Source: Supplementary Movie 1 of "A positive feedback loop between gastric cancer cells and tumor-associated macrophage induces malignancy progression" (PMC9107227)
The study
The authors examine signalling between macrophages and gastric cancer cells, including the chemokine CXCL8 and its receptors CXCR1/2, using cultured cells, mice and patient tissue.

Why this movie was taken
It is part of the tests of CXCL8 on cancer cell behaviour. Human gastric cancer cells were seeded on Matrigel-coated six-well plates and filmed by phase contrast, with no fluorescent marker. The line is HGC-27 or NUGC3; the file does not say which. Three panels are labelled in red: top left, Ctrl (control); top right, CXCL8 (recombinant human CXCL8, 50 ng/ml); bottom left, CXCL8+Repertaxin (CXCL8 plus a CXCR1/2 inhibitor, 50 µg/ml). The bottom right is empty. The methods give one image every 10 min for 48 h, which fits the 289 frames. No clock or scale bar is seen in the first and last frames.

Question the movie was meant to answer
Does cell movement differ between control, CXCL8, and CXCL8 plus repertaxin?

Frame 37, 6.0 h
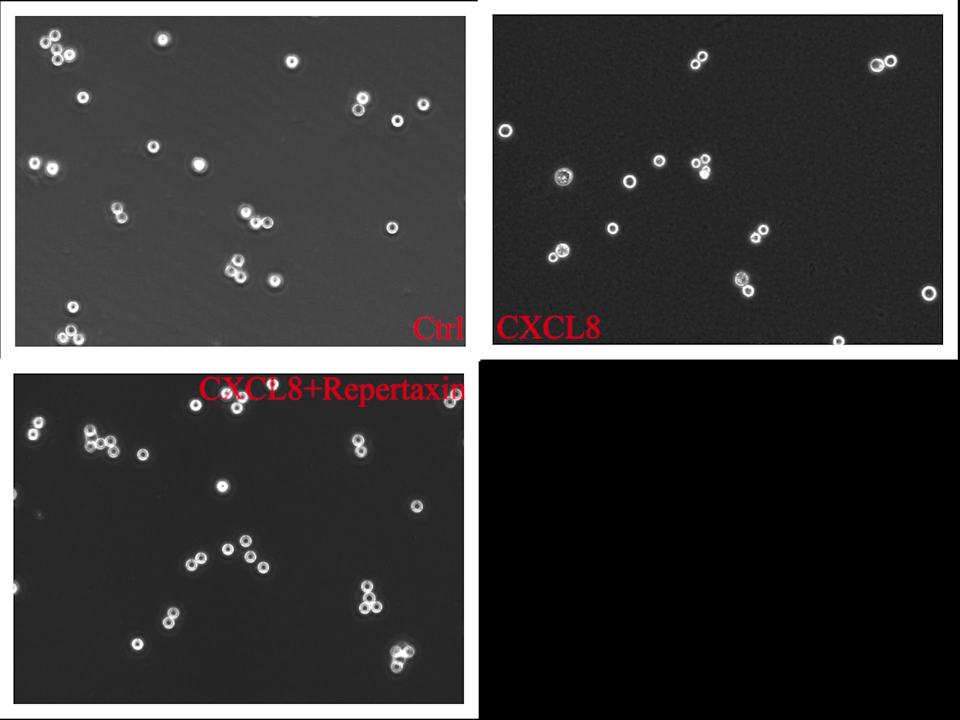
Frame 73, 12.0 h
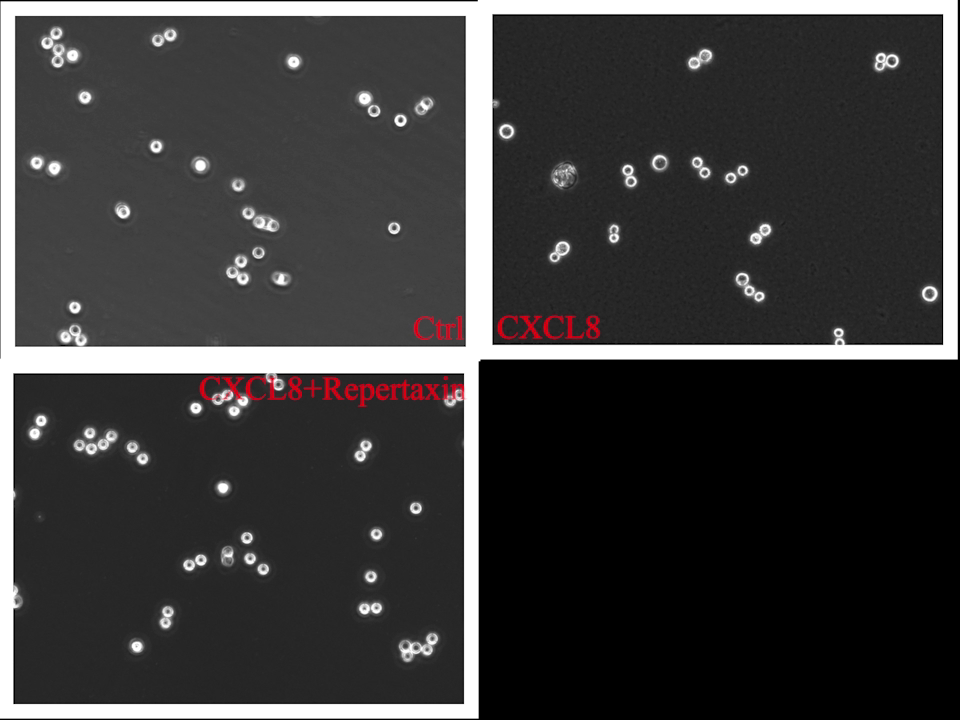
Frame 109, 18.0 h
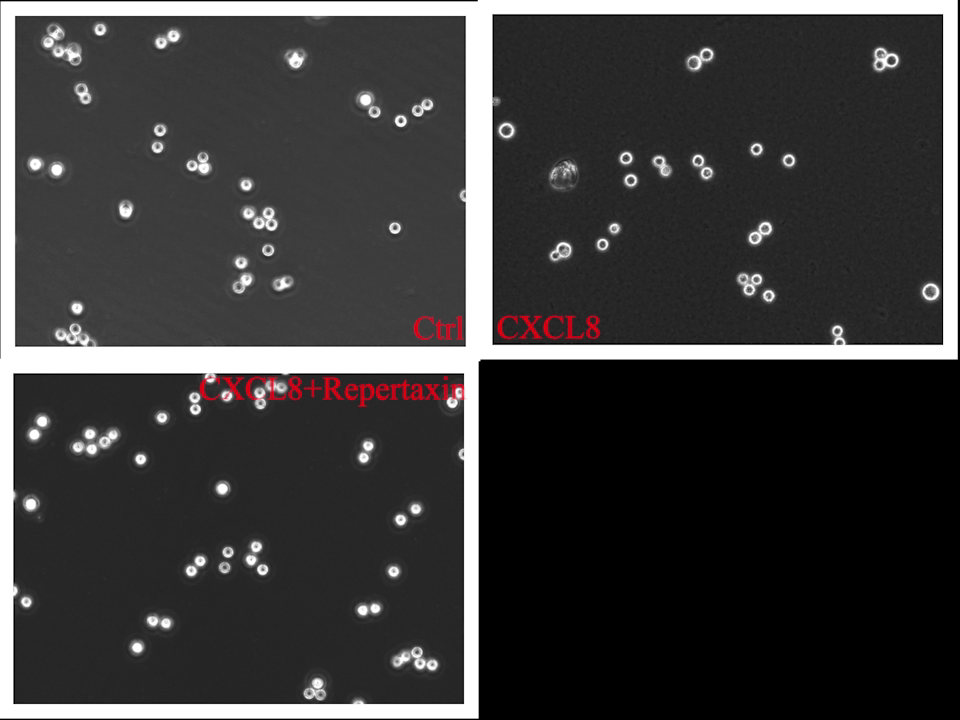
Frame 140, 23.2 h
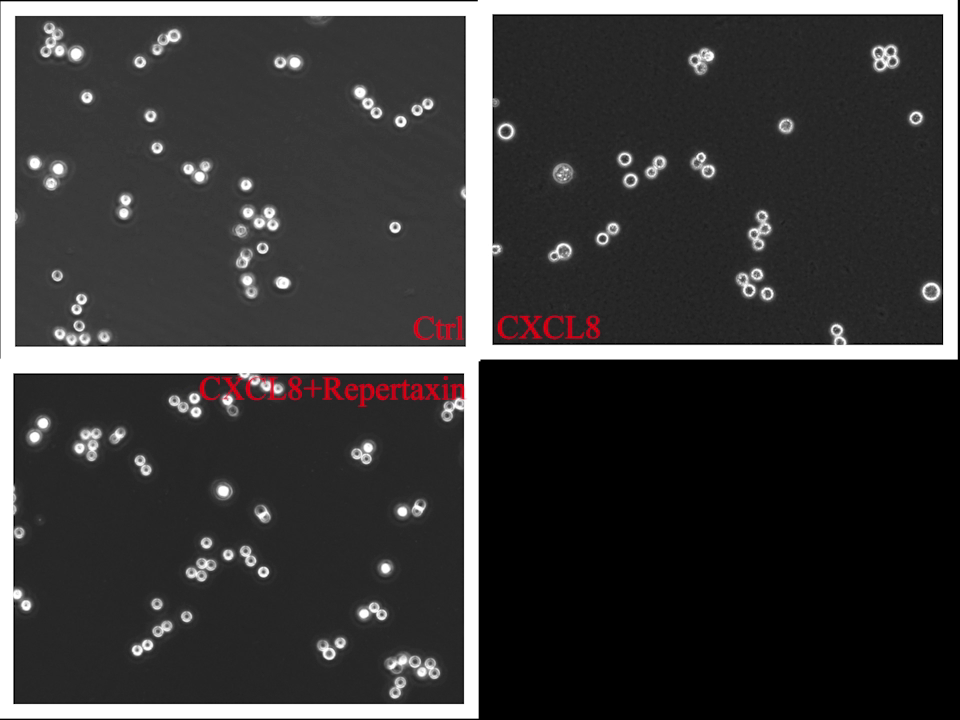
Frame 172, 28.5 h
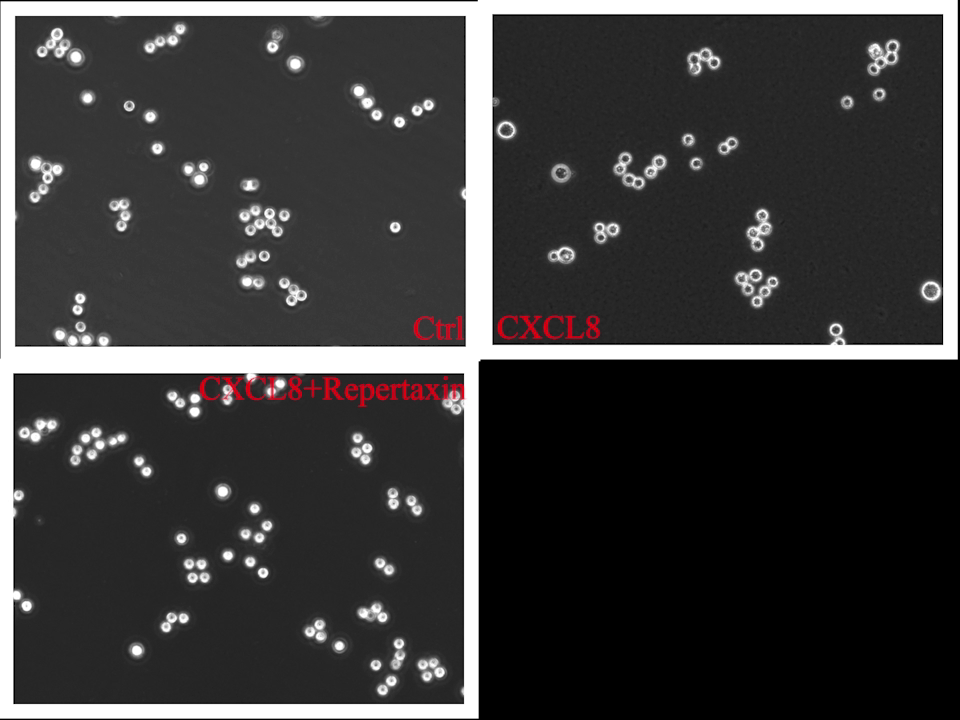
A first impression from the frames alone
Pairs that become one outline and reopen could be cell-in-cell (entosis-like) rather than stacking or fusion. Seen in frames: a control sister pair shows one outline partly inside another near 10.8 to 12 h, a single round outline near 15 to 17.7 h, two lobes at 18 to 19 h, and two cells by 21.8 h, then four at 24.7 h. Both cells evidently stayed viable. Another control pair looks single near 32.8 h and two-lobed again by 34.2 h. Established: entosis is favoured by weak matrix adhesion and mitotic rounding. The inner cell can escape, divide or die, and the host can fail cytokinesis and become polyploid. Inference: one process might link the merging, reopening and multi-lobed divisions. The notes considered only stacking, furrow regression and fusion, and vertical stacking remains a strong alternative here.

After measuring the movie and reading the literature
Sister cells tumble over each other, not engulfment
In three pairs of sister gastric cancer cells that seem to merge into one round cell and reopen, the closed outline is too small for one cell to hold the other, so the pairs are probably two attached balls rocking over each other under a flat camera view.

What cannot be tested comes first: the movie has no depth information, no membrane colours and no ROCK inhibitor. That one cell lies above the other is an inference.

The reader saw sister pairs become one round outline and reopen. This is real, but the still frames hid its speed. In the left-of-centre control pair, born at frame 37, the rings slide across each other from frame 61 and look like one cell at 67; the pair then opens and closes repeatedly until about 21 h, sometimes within one or two frames. Both rings can be seen crossing. The brighter lobe stays nearly fixed while the dimmer one moves and reappears on different sides. Each sister later divides, so the "four cells" are two ordinary divisions. That fate was followed only for this pair.

Size is the main test of enclosure. A sphere holding two sisters should have about 1.59 times one sister's area. In 3 of 3 pairs measured (two control, one CXCL8), every closed frame was smaller than that, 30 of 30 at threshold 50 and all frames at four other thresholds. In control 2 and the CXCL8 pair all 7 closed frames were nearer one sister's size. Control 1 is weaker: 14 of 23 were nearer the sister, 9 nearer enclosure, and none was below the mother's outline. Two earlier measurements, a threshold of 110 and the ring-edge radius, also did not cleanly favour stacking. Growth, blur and added brightness could explain this, but that is not shown.

The nearest work I opened shows mitosis-driven entosis between daughters, with true enclosure and mostly inner-cell death; another reports stages lasting hours with some escape. Reversal in about ten minutes fits neither well.

One process does not link all events. A different CXCL8 pair shows a continuous peanut outline before separating, and two cases in the NUGC3-like movies re-merge after division, one without reopening by the last frame viewed. Furrow regression remains possible there and is untested.

Rocking recurs clearly in 1 of 5 other movies, an HGC27-like si-CXCR1/2 panel. It occurs in control and CXCL8 here, with partial overlap in the repertaxin panel; frequency and treatment dependence were not measured. Fig. 3A shows these same HGC27 fields. Figs 3 and 4 and Supplementary Fig. 2 plot only stills, tracks and distances for the movies.

Verdict: observation confirmed; cell-in-cell not supported; projection overlap likely, about 88%, for these three pairs only.

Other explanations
1) Entosis with escape, about 5%. For: rounding, recent mitosis, weak spreading; 4 of 13 inner cells exited in PMC5624876; control 1's outline is larger than one sister in most closed frames. Against: 0 of 3 pairs reaches the enclosure outline; no vacuole or crescent seen; reversals in about 10 min against stages of 1, 7, 3, 3 and >24 h. Timely division of both sisters was followed only in control 1.
2) Furrow regression or fusion and re-cleavage, about 6%. For: another CXCL8 pair (x=636, y=180) has a continuous peanut outline at frames 52-63 before separating; the CXCL8 pair at x=694 has a blended interior; two NUGC3-like cases re-merge after division. Against, in control 1: both full rings visible in overlap and repeated opening without mitosis. This rival is less well excluded for the CXCL8 pair.
3) Exchange of cells, focus or compression artefact, about 1%: frames are continuous and no neighbour is near control 1.

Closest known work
Nearest opened: PMC5505699 (eLife 2017, passages read): mitosis-driven entosis, including one daughter invading the other, with enclosure shown by confocal and CLEM and mostly inner-cell death. Same: sisters, after mitosis. Differs: here the outline is too small for enclosure, reversal is fast, and control 1's cells live. PMC5624876 (Sci Rep 2017, passages read): entosis over hours, 4 of 13 inner cells exit. PMC4091095 (search opening only): cell-in-cell invasion at low adhesion. Searches for gastric or HGC-27 entosis and for rotating doublets gave no direct match. What is left as new: nothing claimed; overlap in projection is ordinary.

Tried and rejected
The automatic merge-reopen detector found the known pair but most candidates viewed were touching neighbours or shape changes, so its counts are rejected as frequencies. My earlier claim that the closed outline is smaller than the mother's was narrowed: it is threshold dependent and fails in control 1. The threshold-110 test and the ring-edge radius did not favour my reading cleanly and are reported as such. Tilt angles are illustrative, since cells grow. A check was cropped off-target.

